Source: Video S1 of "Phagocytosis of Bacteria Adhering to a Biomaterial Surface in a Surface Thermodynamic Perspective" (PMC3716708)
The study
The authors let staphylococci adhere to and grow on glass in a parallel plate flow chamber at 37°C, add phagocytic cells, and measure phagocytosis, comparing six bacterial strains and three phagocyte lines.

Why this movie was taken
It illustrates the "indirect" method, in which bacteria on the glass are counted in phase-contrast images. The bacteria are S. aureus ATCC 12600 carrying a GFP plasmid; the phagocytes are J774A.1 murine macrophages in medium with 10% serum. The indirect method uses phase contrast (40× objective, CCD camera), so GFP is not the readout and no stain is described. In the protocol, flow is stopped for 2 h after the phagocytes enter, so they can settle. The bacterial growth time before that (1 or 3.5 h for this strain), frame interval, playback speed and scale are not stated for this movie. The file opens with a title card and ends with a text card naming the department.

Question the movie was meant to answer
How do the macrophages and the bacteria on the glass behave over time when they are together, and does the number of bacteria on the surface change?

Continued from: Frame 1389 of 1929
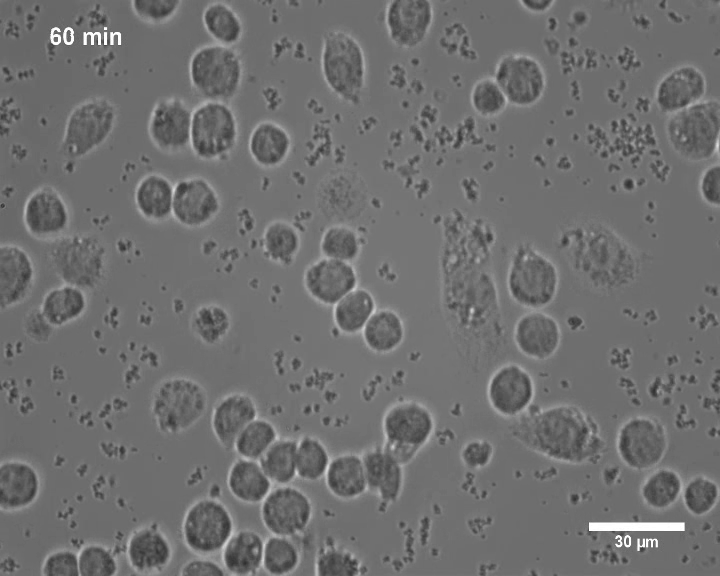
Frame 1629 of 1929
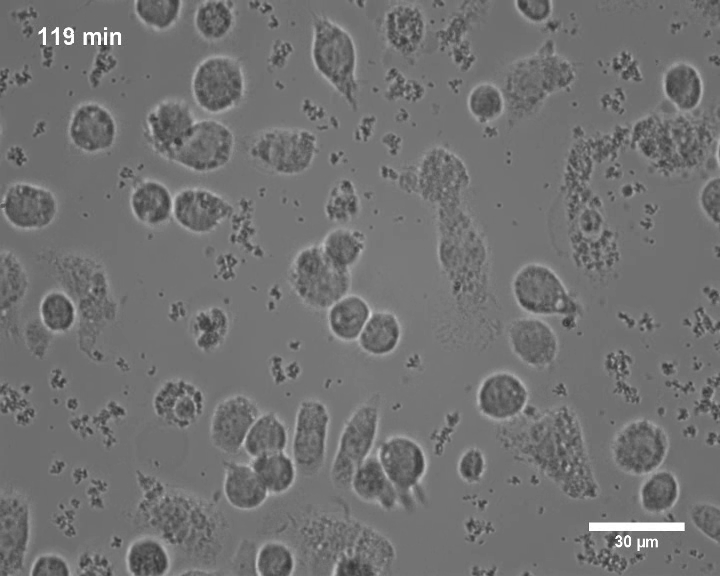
More macrophages have switched from resting to hunting, and clearance now comes in fast local bursts. In the lower row, two round cells push narrow tips toward a staphylococcal patch by 99 min, stretch up to it by 109 min with cocci at their margins, and leave mostly bare glass by 119 min. Removing several clusters within about 20 min suggests whole groups are gathered at once, probably by actin-driven protrusions breaking their hold on the glass. That shows removal; closure of phagosomes cannot be seen.

The dense patch in the upper right is also largely gathered up: two flattened macrophages reach it by 99 min and are packed with coccus-sized bodies by 119 min, which could be inside, on or beneath them.

The small cell that paled early draws in its margins after about 98 min and is round and dark again by about 104 min, so it had spread rather than lysed; by 119 min it is shrunken and lobed, like the still, lobed cell left of centre. Crowding with bacteria or cell death could both produce that.

Roundness therefore does not mark an inactive cell, as I had implied. Many cells still contribute little, however, and some clusters beyond their reach look fuller, probably through growth.

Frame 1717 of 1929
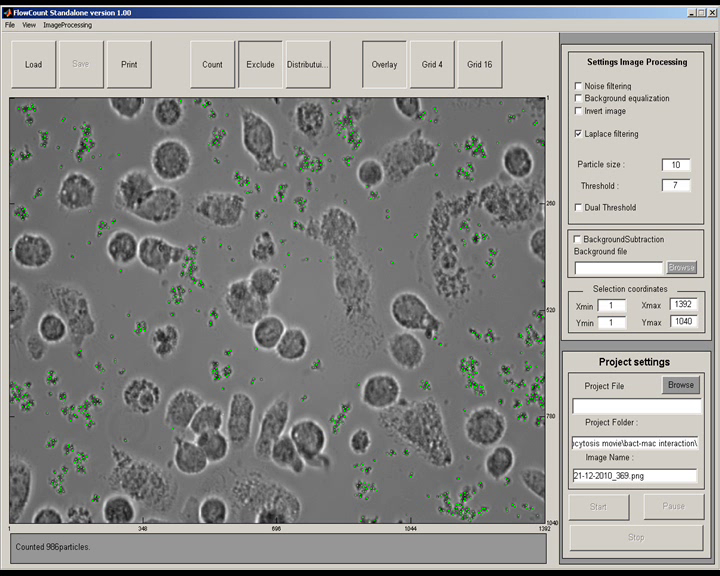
The macrophages have left far fewer staphylococci on open glass: the software counts 986 particles, against 2,970 in the growth image from another run, about 1.5 million per cm² with the same conversion. That number does not measure uptake. The software's exclude function is switched on and macrophages carry almost no markers, even the upper-right cells packed with coccus-sized bodies, so bacteria inside, on or beneath them are left out.

The bacteria-only field at 0 min offers a fairer comparison. It held about as many separate spots as the growth field, and 40 to 50% of them lay where macrophages stand at 120 min, so hiding alone could account for nearly half. On the glass still exposed, separate spots fell by a further 40 to 50%, but the area darkened by bacteria fell only about 15%, because the survivors form larger, denser clusters that merge into one another. Real gathering or detachment therefore happened there, supporting the local clearance seen earlier, while growth of the remaining clusters replaced much of it.

The image closely resembles 119 min, with small shape changes, such as a macrophage at left of centre pushing its tip against a cluster. Many groups remain marked beyond the macrophages' reach, so removal is incomplete.

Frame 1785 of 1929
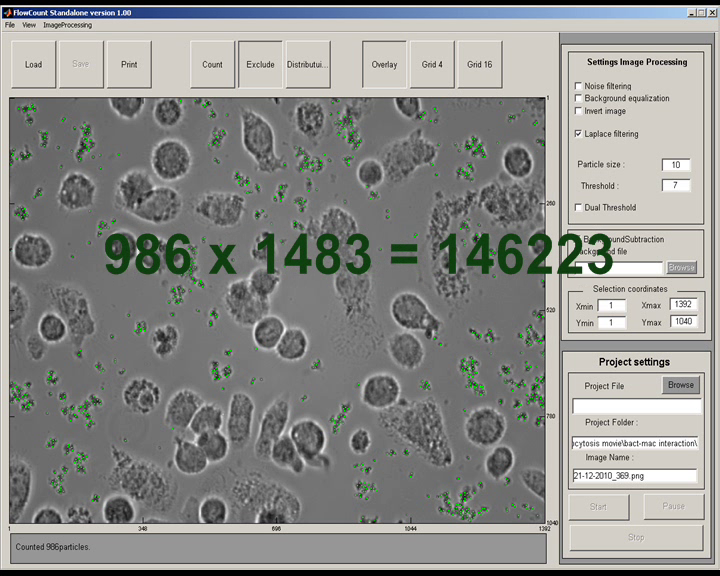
The macrophages and staphylococci do not change here, because this is the same still with its count being converted to density: 986 × 1483, about 1.46 million bacteria per cm² (the last digit is not yet shown). The same factor gives roughly 0.99 million after adhesion, 4.4 million after growth and 1.46 million after macrophage exposure, but the three counted images carry different dates, so they illustrate the steps rather than follow one population.

The conversion spreads the bacteria over the whole field, including glass under macrophages where almost none are counted. If macrophages occupy about a third of it, exposed glass still carries about 2.2 million per cm², a fall of about half rather than two thirds. Shared among some 50 macrophages, that loss is roughly 20 bacteria each, but the earlier clearance was uneven, so a few active cells probably took many more. Detachment would lower this figure, while continued division would mean more were removed.

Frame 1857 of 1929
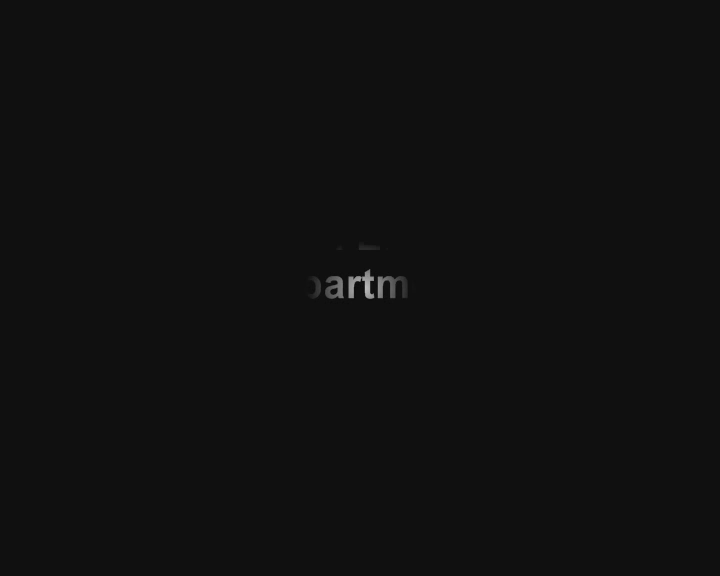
The macrophages and staphylococci do nothing new here: the final still is held until the density is complete, 1,462,238 bacteria per cm², and then gives way to the closing department card. The movie therefore ends with the contest unfinished. The bacteria on open glass are about a third of the growth count, still above the adhesion count, and many clusters lie out of any macrophage's reach.

That remainder matters because growth can undo clearance. If uptake stopped, about 1.6 doublings of the survivors would restore the density before macrophages; how long that would take is unknown, because neither stage gives a reliable division rate.

The movie supports local removal by active macrophages, but not how many bacteria were engulfed or killed. A macrophage-free control would measure growth and detachment, and staining only outside bacteria would separate uptake from concealment.

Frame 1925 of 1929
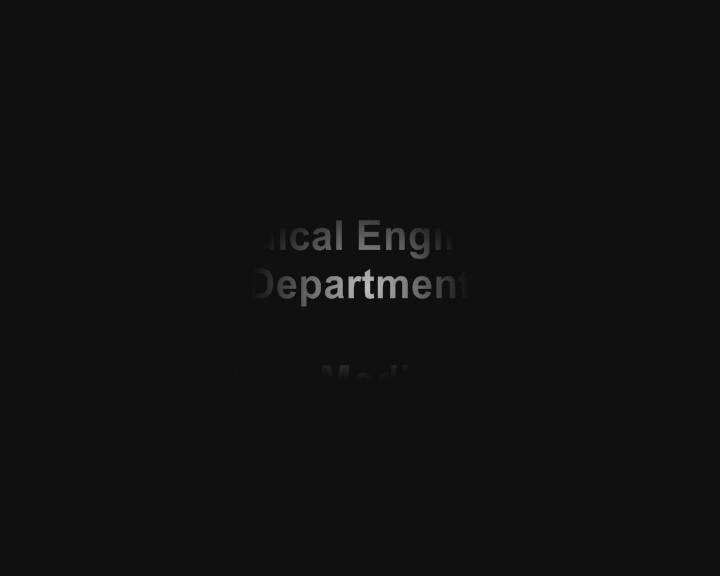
The macrophages and staphylococci do not reappear: the interval holds only the closing department card, which brightens and fades, so it adds nothing about uptake, growth or detachment.

The answer to the movie's question therefore rests on the earlier images, which come from three separate runs. The staphylococci settled as scattered cells; in broth they lagged, then thickened into small clusters partly by division and largely by late arrivals. The macrophages lowered the number on open glass in uneven, local bursts as individual cells reached and gathered groups within their range, while clusters out of reach grew. Since many macrophages stayed round while others cleared whole patches, the limit within two hours was probably how often a cell made contact and began to pull, more than how many bacteria an active cell could take. That remains a guess, because the fate of gathered bacteria was never visible here: they may have been engulfed and killed, engulfed but still alive, or merely held at or beneath the macrophage.

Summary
*S. aureus* cannot swim, so delivery from suspension governs colonisation, and wall bonds then hold each coccus to the glass. The nearly bare surface gained scattered, stationary cells at a steady rate after about 4 min, and the adhesion count reached 666. In TSB, in another field, spots stayed near 600 until about 120 min. Some founders then formed doublets and small clusters, but between 192 and 208 min the number jumped 1.75-fold, largely through groups appearing on bare glass. The growth count was 2,970.

In the third field the glass held bacteria alone at 0 min, and about 50 macrophages stood among them a minute later. Most stayed round at first while a few swept up neighbouring groups, leaving bare glass within 25 to 60 min. Between about 99 and 119 min more cells joined in, and whole groups disappeared from open glass, probably through actin-driven reach and retraction. The final count was 986. Distant clusters persisted and became larger, so growth probably opposed clearance.

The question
The movie answers this partly. Bacterial number on open glass clearly changed: it rose by adhesion (frames 241–453), rose during the growth step (701–1037) by division and late settling, and fell with macrophages present (1137–1717). Clearance was local and uneven: frame 1389 shows bare glass near an active macrophage alongside many intact clusters, and frame 1629 shows later bursts.

The fall is not a measure of phagocytosis. The three counted images carry different dates and fields, and the first used other software settings, so 666, 2,970 and 986 do not follow one population. Within the third field, 40 to 50% of the starting spots lay where macrophages stood at 120 min; on exposed glass separate spots fell a further 40 to 50% but bacterial area only about 15%. Bacteria in, on or beneath macrophages were excluded, and growth and detachment were uncontrolled. No frame shows a phagosome closing or a bacterium being killed; the paper's confocal stack, Video S2, does show GFP cocci inside the outlines of J774A.1 cells, so engulfment occurs in this system. Densities also depend on a conversion that disagrees with the scale bar.

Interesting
1. Slow founders, late arrivals. Adhered cells barely multiplied for two hours in TSB, and about a third of founder sites still held one cell at 220 min, while ready-made groups settled late. Recovery from PBS, dead founders or a surface response could explain the slow start; faster growth elsewhere in the chamber could supply the arrivals. The pattern is clear; its causes are not. Following single founders with a viability dye while bacteria-free medium is supplied would separate division from settling.

2. Clearance by groups and by few cells. Whole clusters vanished within about 20 min beside active macrophages while others stayed round. Cohesion between sister cells could make clusters easier to collect, or contact could switch macrophages on. In J774.1 cells, a lamellipodium pushed under *E. coli* lifts it from glass [PMC3791455]. I am fairly sure of the unevenness, not the mechanism. Tracking actin-labelled macrophages against single cocci and clusters, with staining of outside bacteria, would test both ideas.

3. Macrophages becoming lobed and still. One cell swept up a patch, rounded, and was lobed by about 57 min; another spread thin and pale, rounded again at about 104 min, then became lobed. The second shows that paling was spreading, not lysis. Overloading with living bacteria or cell death could cause the lobing; in other work macrophages have a finite capacity to kill *S. aureus* [PMC4778410]. Confidence is low, since few cells were affected. Propidium iodide with GFP imaging, using live and killed bacteria, would distinguish these.

